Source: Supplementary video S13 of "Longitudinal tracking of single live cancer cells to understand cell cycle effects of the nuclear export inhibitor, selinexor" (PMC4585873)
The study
The authors follow individual live human HT1080 fibrosarcoma cells by time-lapse microscopy to relate cell cycle stage to response and fate under different drugs. Selinexor binds exportin-1 and blocks nuclear export.

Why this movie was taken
It is one of several single-cell examples from cultures in 1 µM selinexor. The cell to follow is in the centre of the field and was born by division in the drug; other cells are visible around it. Cells stably express the FUCCI reporters: red (mKO2-hCdt1) marks G1-phase, red plus green (yellow) early S-phase, green alone (mAG-hGeminin) later S-phase, G2-phase and mitosis; the green probe is degraded at anaphase. Single fluorescence panel, no phase-contrast. Images were taken every 10 min; a green clock in the frame gives hours, from 0 h to 41 h. No scale bar is given.

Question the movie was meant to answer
How do the cell cycle reporters in a cell born in selinexor behave over time, and what is the fate of that cell?

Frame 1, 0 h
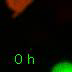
HT1080 fibrosarcoma cells here report their cell cycle position through two ubiquitin ligases that work in alternation. APC/C, active from anaphase through G1, destroys the geminin reporter; SCF-Skp2, active in S and G2, destroys the Cdt1 reporter. A G1 cell therefore accumulates Cdt1 in its nucleus, an early S-phase cell briefly carries both reporters, and a later cell carries geminin alone until anaphase. Selinexor blocks exportin-1, trapping in the nucleus proteins that normally leave it; from other work, these cargoes include p53, p21 and FOXO factors, which can restrain cycling or promote death. The experiment asks whether a cell that starts its whole cycle under this block can pass G1, replicate and divide, or whether it arrests or dies.

The followed cell shows essentially neither reporter at the centre of the field. That fits a cell just born: geminin was probably cleared at anaphase, and Cdt1 takes hours to build up and mature to visible fluorescence. Without phase contrast, its outline and health cannot be judged. The neighbours show that the culture is unsynchronised: one is strongly Cdt1-positive, in G1 or possibly entering S, and another is bright with geminin, in S, G2 or mitosis.

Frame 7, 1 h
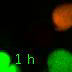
The followed cell is still in the reporter-poor gap after birth. Geminin stays undetectable, as expected if APC/C remains active, and Cdt1 has not risen clearly above background. An hour is short for the Cdt1 reporter to accumulate and its fluorophore to mature, so this silence is no sign yet of drug arrest or death.

The neighbours' positions changed mostly together early in the hour, so much of their apparent movement probably comes from the view being re-centred on a migrating daughter, and they need not have moved that far themselves. The Cdt1-positive neighbour has shifted slightly toward a mixed signal, a hint that geminin is beginning to build up as it nears or enters S-phase, though the change is small. Geminin-positive nuclei of very different brightness now flank the cell, and the brightest is lobed, either one misshapen nucleus or two touching. Some cells therefore hold substantial geminin in selinexor, but these frames do not show whether they are progressing.

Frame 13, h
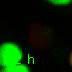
The geminin-positive neighbour beside the followed cell appears to have divided in selinexor. It rounds up, as a cell does in mitosis, then within one 10-minute step is replaced by smaller, much dimmer bodies, and their geminin is almost gone about 20 minutes later. That order fits APC/C-Cdc20, then APC/C-Cdh1, destroying geminin from anaphase onward. Rupture in cell death could also lose signal, but rounding before the split makes division likelier. At least this cell, then, can finish mitosis with exportin-1 blocked, though how long it had been exposed is unknown.

The followed cell has begun to show very faint Cdt1, consistent with early G1. The brief mixed signal over it is probably one of the new daughters, still clearing geminin, lying against or over it; its quick fading argues against S-phase entry.

The Cdt1-positive neighbour shifts further toward a mixed signal, strengthening the case for S-phase entry, while the brightest geminin-positive cells remain bright, without visible mitotic exit.

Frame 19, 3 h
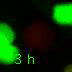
The followed cell is settling into early G1. Its Cdt1 signal is still faint but roughly doubles over the hour, and it fills a broader, rounder nucleus with no detectable geminin. This fits low SCF-Skp2 and active APC/C, allowing Cdt1 to build up. The wider nucleus probably reflects post-mitotic import and chromatin decompaction as the cell spreads. Blocked export could add to nuclear growth, but at this faintness part of the apparent expansion may be signal crossing the detection threshold. The overlying mixed signal is gone within about 10 minutes, supporting the earlier view that it came from a neighbour.

The Cdt1-positive neighbour shifts from a Cdt1-weighted to a more evenly mixed signal, so S-phase entry under selinexor now looks likely. The lobed geminin-positive body shows a boundary and unequal brightness, favouring two touching nuclei. Another bright geminin-positive nucleus, elongated and so probably interphase, comes closer without losing reporter.

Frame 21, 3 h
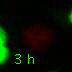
The followed cell continues in early G1, with Cdt1 alone and no detectable geminin. Its nuclear Cdt1 brightens by about a fifth over 20 minutes, but the visible nucleus draws in by a similar amount, so the total signal is unchanged and compaction or focus could explain the step. This is too short an interval to show new accumulation by itself; the slow climb since about 2 h is better evidence that synthesis and fluorophore maturation outpace degradation, with SCF-Skp2 low and APC/C active. It also means the cell is probably still making protein under selinexor, but G1 arrest and normal G1 look the same this early. The earlier nuclear expansion does not continue.

The geminin-positive neighbours on opposite sides both move away from the followed cell. Re-centring alone cannot separate them in opposite directions, so at least some of these cells are migrating with export blocked. Their shrinking visible areas reflect their leaving the field, and the mixed-signal neighbour is also almost out of view, so none of this shows reporter loss or mitotic exit.

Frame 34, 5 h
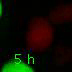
The followed cell is now clearly in G1. Its Cdt1 reporter climbs gradually through the interval to well above its 3 h level, and geminin stays undetectable, so APC/C probably remains active and SCF-Skp2 low. Its nucleus also goes from broad and ill-defined to a smoother oval. Some of that brightening may reflect a more compact nucleus, but continued Cdt1 accumulation is the simpler main cause. Nothing yet separates a normal G1 from a selinexor-induced arrest.

A smaller Cdt1-positive nucleus presses against or overlaps the followed one around 4 h, and the two nuclei are then seen apart. This is probably a passing G1 neighbour: neither nucleus shows geminin or a mitotic figure, which argues against division. It and the other faint Cdt1-positive nuclei nearby could include the sister or the daughters born around 2 h, but their lineage cannot be traced.

The lobed geminin-positive pair approaches and leaves still bright, showing migration without mitotic exit.

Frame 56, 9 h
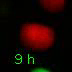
The followed cell stays in G1 and keeps accumulating Cdt1. Its nuclear signal rises unevenly by about 40% from 5 h to a little before 9 h, then steps up by more than half within about 20 minutes, while geminin remains undetectable. SCF-Skp2 therefore probably stays low and APC/C active, so the cell has not visibly entered S-phase. Cdt1 synthesis probably accounts for the slow climb. The late step is too quick for synthesis alone: the nucleus draws in by about 15%, and a neighbouring Cdt1-positive nucleus brightens in the last 10 minutes too, so a shared change in focus or exposure probably adds to it.

The nucleus turns and changes shape without fragmenting, which fits a migrating, living cell. Nine hours is already long for G1: in the untreated cell the same study shows, geminin appears about 5 h after division. Trapped p53 or p21 could be delaying S-phase entry, but this is not yet proof of arrest. The neighbour's late brightening is shared with the followed cell, so it is no separate evidence of Cdt1 accumulation. A geminin-positive cell comes and goes beside it without a visible division.

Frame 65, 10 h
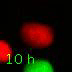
The followed cell remains in G1, and its Cdt1 reporter has roughly levelled off for now. The nuclear signal dips by about a fifth near 9.5 h, recovers, and spikes briefly near 10.5 h when the nucleus is narrowest, but the total in the nucleus ends where it began. Geminin stays undetectable, so APC/C is probably still active and SCF-Skp2 low. A dip that reverses is not the sustained Cdt1 loss expected when S-phase begins. A Cdt1-positive neighbour dims in the same frame as the dip, so focus or exposure probably contributes, and the nucleus turning and flattening along one side explains the spike. The reshaping without fragmentation fits a live, moving cell.

A geminin-positive neighbour, in S or G2, moves in close and then partly withdraws. Its smooth, broad nucleus keeps its reporter and shows no mitotic exit. Another neighbour enters view with much stronger Cdt1 than the followed cell. It may have spent longer in G1, but its history is unseen. G1 delay and arrest still cannot be told apart.

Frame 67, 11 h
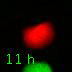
The followed cell remains in G1, with Cdt1 alone and geminin still undetectable, so SCF-Skp2 probably stays low and APC/C active, with no sign of S-phase entry. Its Cdt1 hardly changes in the first 10 minutes and then brightens by about a quarter in the second. That jump comes as the nucleus draws in from a broad oval to a smaller, more angular shape with an indented edge, its area falling by nearly a fifth while the total signal barely changes. The same reporter packed into a thicker, less spread nucleus therefore explains most of the gain. Shape changes like this can mask slow accumulation, so the recent levelling-off is uncertain.

The indentation probably reflects cytoskeletal forces on the nucleus as the cell moves. A single intact body with no fragments gives no evidence of apoptosis. The adjacent geminin-positive nucleus dims and then partly recovers, staying smooth and broad, so it has not exited mitosis. The strongly Cdt1-positive neighbour simply leaves view.

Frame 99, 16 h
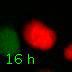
The followed cell is still in G1 at 16 h, long enough that a drug-induced delay is now likely: in the untreated cell the same study shows, geminin appears about 5 h after division. Here geminin never appears, so APC/C probably stays active. Cdt1 falls back within 10 minutes of the 11 h peak, then climbs unevenly, dipping near 14 h and reaching a higher level by 15 to 16 h, where it begins to saturate the display. Drops that recover without geminin are not S-phase entry, and they support reading the 11 h surge as mainly nuclear thickness or focus. Retained p53, p21 or FOXO proteins could be blocking CDK2 activation, but this movie does not show them, and permanent arrest remains unproven.

The nucleus becomes deeply notched by 12 h, rounds out, then indents and turns again. This reversible deformation fits cytoskeletal forces in a living cell rather than apoptotic fragmentation.

A neighbour carrying geminin with some Cdt1 touches it at 12 h; probably the same nucleus shows geminin alone by about 13.5 h. If so, it has completed its reporter switch within 2 h of being seen, so selinexor does not hold every cell in G1.

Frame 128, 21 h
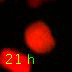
The followed cell is probably leaving its long G1 and starting S-phase. Its nucleus carries Cdt1 alone to about 18 h, then a weak geminin signal joins it around 18 to 19 h and strengthens gradually through 21 h. Geminin can persist only once APC/C-Cdh1 is being switched off, so CDK2 activity, perhaps with Emi1, has probably overcome whatever restrained it. Cdt1 stays high, partly saturating the display so that its true peak is hidden, and dims only slightly by 21 h, as expected if SCF-Skp2 has at most begun to degrade it. Bleed-through from strong Cdt1 is unlikely, because an equally bright or brighter G1 neighbour that moves in close shows no such shift.

The 16 h reading of a delay still holds, but permanent arrest now looks unlikely: about 18 to 19 h of G1 under blocked export is some three to four times the untreated example, yet its exit has not closed. DNA synthesis itself is not shown. The nucleus keeps indenting and rounding, intact, while the geminin-positive neighbour migrates out of view without visible mitotic exit.

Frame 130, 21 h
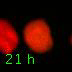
The followed cell holds at the G1-to-S transition with both reporters in its nucleus. Over about 20 minutes its Cdt1 brightness falls by almost a tenth, but the nucleus spreads slightly and the total changes little, and the Cdt1-positive neighbour dims more over the same time. Flattening, focus or exposure can therefore account for the dimming, and Cdt1 degradation is not yet shown. Geminin is unchanged in the first 10 minutes and about a third brighter in the last frame. The neighbour shows no such gain, so bleed-through or exposure would not explain it simply, but one frame cannot establish a lasting rise. What is firm is the presence of geminin in a nucleus still rich in Cdt1, so APC/C-Cdh1 probably stays restrained, while the neighbour shows Cdt1 alone and appears to remain in G1 under the same drug.

The neighbour is carried from behind the followed cell to alongside it, while another Cdt1-positive cell leaves view in the same direction. This shared shift probably reflects, at least in part, the followed cell's own migration as the view re-centres on it. Its nucleus stays intact, with no sign of death.

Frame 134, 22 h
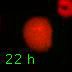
The followed cell remains at the G1-to-S boundary, with no further advance. Its nuclear Cdt1 dims by about 15% over about 40 minutes, but the nucleus rounds out and spreads by a similar fraction, so the total Cdt1 is almost unchanged. Flattening therefore explains the dimming, and no SCF-Skp2-driven loss is visible yet. Geminin falls back to its level of about 21 h and then holds, so the brighter geminin of the last note was a brief fluctuation rather than a lasting rise. A global exposure drop is less likely, because G1 neighbours remain bright. APC/C-Cdh1 is probably restrained enough for some geminin to persist, but geminin is not building up and firm S-phase entry is still not shown.

The nucleus loses its flattened side and stays intact, with no sign of death. Two Cdt1-only neighbours drift the same way, one leaving and one arriving, which fits the followed cell still migrating. The arriving nucleus has a sharp dark spot, probably a nucleolus excluding the reporter.

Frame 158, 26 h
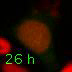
The followed cell now appears to be entering early S-phase, though slowly. Its nuclear Cdt1 total holds nearly steady until about 24 h and then falls by more than a third by 26 h, so SCF-Skp2 is probably now degrading it with APC/C-Cdh1 held off. The drop in brightness looks sharpest between 25 and 26 h, but the nucleus spreads at that moment, which exaggerates the step. G1 neighbours stay bright, so exposure cannot explain the loss; this strengthens the case for S-phase entry left open at 22 h. Geminin brightens by about a third, nearly all of it after 24 h, so the growing geminin share comes from both reporters, mostly from Cdt1 loss. Weak synthesis or partial APC/C activity under selinexor could explain the slow geminin gain, but neither is shown.

A faint geminin-channel haze appears around the nucleus from about 24 h, probably cytoplasmic reporter or autofluorescence in a spread, living cell. A Cdt1-positive neighbour overlaps the nucleus at 25 h and then moves off, so no division occurred. Several G1 neighbours suggest delay is common here.

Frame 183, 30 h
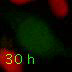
The followed cell has completed the reporter switch into S-phase under selinexor. Its nuclear Cdt1 falls steadily and ever faster from 26 h, first halving in nearly 2 h and later in under 1 h, passes through an even mix with geminin near 28 h, and is nearly gone by 30 h, leaving geminin alone. This is the loss expected from active SCF-Skp2. Neighbouring G1 nuclei keep strong Cdt1, so bleaching or a global exposure drop cannot explain it. The two reporters have overlapped for about 11 h, against about 2 h in the untreated cell the same study shows, so entry into S-phase was also slow, probably because CDK2 activity rose weakly. A later report on this line describes selinexor-treated cells with S-phase at least twice the normal length (PMC5503625).

Geminin remains dim, well below the bright geminin-positive cells seen early on, and barely rises over the interval. A brief brightening near 29.5 h comes while the cell is elongated and is lost within about 20 minutes, so it reads as shape or focus, neither accumulation nor mitotic exit. The signal also extends through a tapered cell body, blurring the nuclear edge; untreated cells show some cytoplasmic geminin too, and the cell has not rounded, so nuclear envelope breakdown is unlikely. Whether DNA replication is proceeding normally is not shown.

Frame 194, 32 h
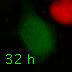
The followed cell accumulates geminin slowly, as expected of a cell moving through S-phase, or already in G2, with APC/C-Cdh1 held off. Beneath the fluctuations its signal rises by only about a fifth over nearly 2 h. Cdt1 does not return, so the reporter switch is holding and SCF-Skp2 probably remains active.

The brighter signal in the last frame at 32 h is not a new burst of synthesis. The cell brightens by about a quarter for single frames roughly every 30 minutes and falls back within 10 minutes, which is too fast and too regular for synthesis and degradation and points to focus or illumination; the 32 h frame is the latest of these. Geminin is therefore still modest for a cell some 13 h after the reporter first appeared, which fits slow progression under blocked export.

The faint tapered extension swings from one side to another, suggesting a spread, motile cell. It has neither rounded nor fragmented, so neither mitosis nor apoptosis is evident, while strongly Cdt1-positive neighbours remain in G1.

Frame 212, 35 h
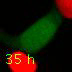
The followed cell remains in S-phase or G2 with APC/C-Cdh1 held off. Its geminin signal swings widely around a slow rise, while Cdt1 stays undetectable. It brightens near 33 h as the geminin-bearing body becomes compact, dims within about 20 minutes as it broadens and rounds, recovers near 34 h as it becomes angular, and ends high at 35 h in an elongated cell. Thickness or focus therefore probably explains most of the swings. Beneath them the level rises by some 40% between 32 and 35 h, so there is slow net accumulation. The brief rounding is not mitotic, since the cell neither condenses into a small bright body nor divides.

By 35 h it is elongated, with faint extensions from both ends, as in a spread, migrating fibrosarcoma cell with a working cytoskeleton. The signal is stronger in the central body, suggesting some nuclear enrichment. Geminin first appeared about 16 h ago, whereas in the same study's control cells mitosis follows geminin by about 10 to 11 h, so slow S-phase or a G2 delay is likely; the reporters cannot separate them. Neighbours passing or touching it still carry strong Cdt1 alone, consistent with widespread G1 delay.

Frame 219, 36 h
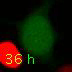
The followed cell stays in S-phase or G2 while it repolarises. It changes from an elongated form to a three-cornered one, then to a broad oval oriented differently. One long extension thins until it is barely visible, while another remains at the far end. Actin-based protrusion and retraction probably drive this, so the cell is alive and still remodelling its cytoskeleton with export blocked.

Geminin dims modestly, mostly within the first 10 minutes or so as the cell broadens, then changes little. Degradation at anaphase would continue toward clearance, so flattening or focus is the likelier cause, and the small gain noted at 35 h may likewise have been mostly shape. Weak APC/C-Cdh1 reactivation in G2 cannot be excluded, but Cdt1 has not returned to support it. The cell shows no compact mitotic rounding, division or fragmentation.

The adjacent G1 neighbour slides along its flank with strong Cdt1 and no visible geminin, so that cell still shows no S-phase entry.

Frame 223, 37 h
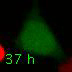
The followed cell stays in S-phase or G2 and keeps repolarising. Over about 40 minutes it changes from an oval to a three-cornered form, drawing out a new tapered corner toward a dim Cdt1-positive neighbour while the long process on the opposite side persists and narrows. A fine side process shows briefly and fades. This fits ongoing protrusion, adhesion and retraction in a live, spread cell, probably driven by actin and myosin, and not mitotic rounding or apoptotic blebbing.

Geminin recovers slightly, mainly in the first 10 minutes or so, then holds as the shape changes. This weakens the possibility raised at 36 h that APC/C-Cdh1 was reactivating in G2, and Cdt1 still does not return. The gain is too small to show real accumulation. About 18 h after geminin first appeared, the cell has not entered mitosis, so slow S-phase or G2 delay remains likely.

The strongly Cdt1-positive neighbour separates from it and is leaving view, still without visible geminin.

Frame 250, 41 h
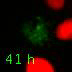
The followed cell dies in S-phase or G2, without dividing, from just before 41 h. Until then it looks alive: its long process retracts during the 38 h frames, the body becomes oval and then round, and geminin rises modestly to its highest sustained level near 40 h, so APC/C-Cdh1 probably stays off. It turns angular, then within 10 minutes dims and gains a ragged, blebbed edge. Over the next half hour it shrinks to less than half its area and breaks into bright lobes and specks, before fading to a dim, speckled remnant.

Shrinkage, blebbing and fragmentation into condensed pieces are what apoptosis would produce. The total geminin signal halves at the start of the collapse and falls again at the end, so some reporter has probably leaked out or been degraded, though fragments leaving focus could add. Anaphase loss is unlikely, because the cell goes from a spread, normal-sized body straight to ragged fragments, with no compact mitotic figure or daughter pair. Neighbours keep bright Cdt1, so lost focus or exposure across the field is unlikely. The death pathway is not shown, but failure some 22 h after geminin appeared fits replication stress or pro-death signalling under blocked export. One neighbour's mixed signal suggests it is entering S-phase.

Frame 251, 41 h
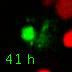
The followed cell's remains lie scattered, which strengthens the reading of apoptotic death in S-phase or G2. Its dim, speckled remnant is now accompanied by a small, compact body bright with geminin, next to a ragged, faint streak and scattered specks. Apoptotic fragmentation would explain this best, with reporter packed into one condensed piece. The body appears too quickly for new synthesis, so reporter already present has probably been concentrated, or a rounded, lifting fragment has moved into focus. Body and debris together hold less geminin signal than the intact cell had, so the dead cell could supply all of it, and the body covers only about a sixth of the intact cell's geminin-bearing area. One bright body beside debris is also not a daughter pair, though an arriving unrelated fragment or a death in early mitosis cannot be strictly excluded. Caspase activation is not shown.

The neighbours shift together as the view re-centres. They keep intact, Cdt1-positive nuclei, so cells under the same drug meet different fates: G1 persists in these, while the followed cell dies after a long G1 and slow S-phase entry.

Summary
HT1080 cells order their cycle with two alternating ubiquitin ligases. APC/C removes the geminin reporter from anaphase through G1, and SCF-Skp2 removes the Cdt1 reporter in S and G2. Selinexor blocks exportin-1; from other work, this retains p53, p21 and FOXO proteins in the nucleus.

The followed cell starts with essentially neither reporter (0 h), shows faint Cdt1 by about 2 h and is clearly in G1 by 5 h. Cdt1 rises overall until it saturates the display from about 15 h, with fluctuations that mostly reflect nuclear shape or focus. Weak geminin joins it at 18 to 19 h, so APC/C-Cdh1 is probably being switched off. Total nuclear Cdt1 holds until about 24 h, then declines ever faster and is nearly gone by 30 h. The cell stays geminin-positive, motile and undivided in S-phase or G2, with geminin only about doubling from 30 to 40 h. Just before 41 h it becomes ragged, shrinks and fragments within about 40 minutes, ending as debris beside a compact geminin-bright body, probably an apoptotic fragment. Several neighbours still carry Cdt1 alone.

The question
The reporters go through the normal order, but slowly: a reporter-poor gap (0 h), Cdt1 alone (clear from 5 to about 18 h), Cdt1 with geminin (about 19 to 30 h), then geminin alone (30 to about 41 h). In the untreated cell the same study shows, geminin appears about 5 h after division, the two reporters overlap for about 2 h, and mitosis follows geminin by about 10 h. The followed cell never visibly divides and dies in S-phase or G2 just before 41 h, about 22 h after geminin appeared.

The movie answers the reporter question and the fate clearly for this cell. It cannot separate S-phase from G2 or identify the death mechanism, and a death at the very start of mitosis is unlikely but not strictly excluded. One treated cell set beside single control examples cannot show that selinexor caused the delay or the death, although a later report on this line describes G1 arrest, S-phase at least twice the normal length and death in S-phase under selinexor (PMC5503625).

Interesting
1. The reporters overlap for about 11 h, against about 2 h in the control example. CDK2 and SCF-Skp2 may activate weakly, or replication may start poorly; EdU incorporation falls in selinexor-treated HT1080 cells (PMC5503625). The overlap is well supported; its cause is a guess. EdU pulses, a live CDK2 sensor and PCNA imaging, with untreated controls, would test this.

2. Geminin stays dimmer than in early geminin-positive neighbours and climbs only about twofold in 10 h, far less steeply than in the control example for the inactive compound KPT-301. Reduced synthesis or partial APC/C-Cdh1 activity could explain it. Its spread into the cell body is weaker evidence of anything drug-specific, because the untreated cell also shows cytoplasmic geminin. Confidence is low to moderate, since brightness cannot be compared exactly between movies. A degradation-resistant geminin reporter and a nuclear marker would help.

3. Cells in the same drug differ: one neighbour probably divides near 2 h, another completes its reporter switch within about 2 h near 13 h, several appear held in G1, and the followed cell dies after leaving G1. Its death may have been prepared in G1: in this line, cells that die in S/G2 under selinexor usually acquired DNA damage 7 to 8 h before S-phase entry, and G1 damage often leads to death or arrest (PMC5503625), so a long G1 need not protect. Confidence is moderate for the different fates and low for this explanation here. Tracking many cells with a live DNA-damage marker and a caspase reporter, with and without p21 loss, would test it.

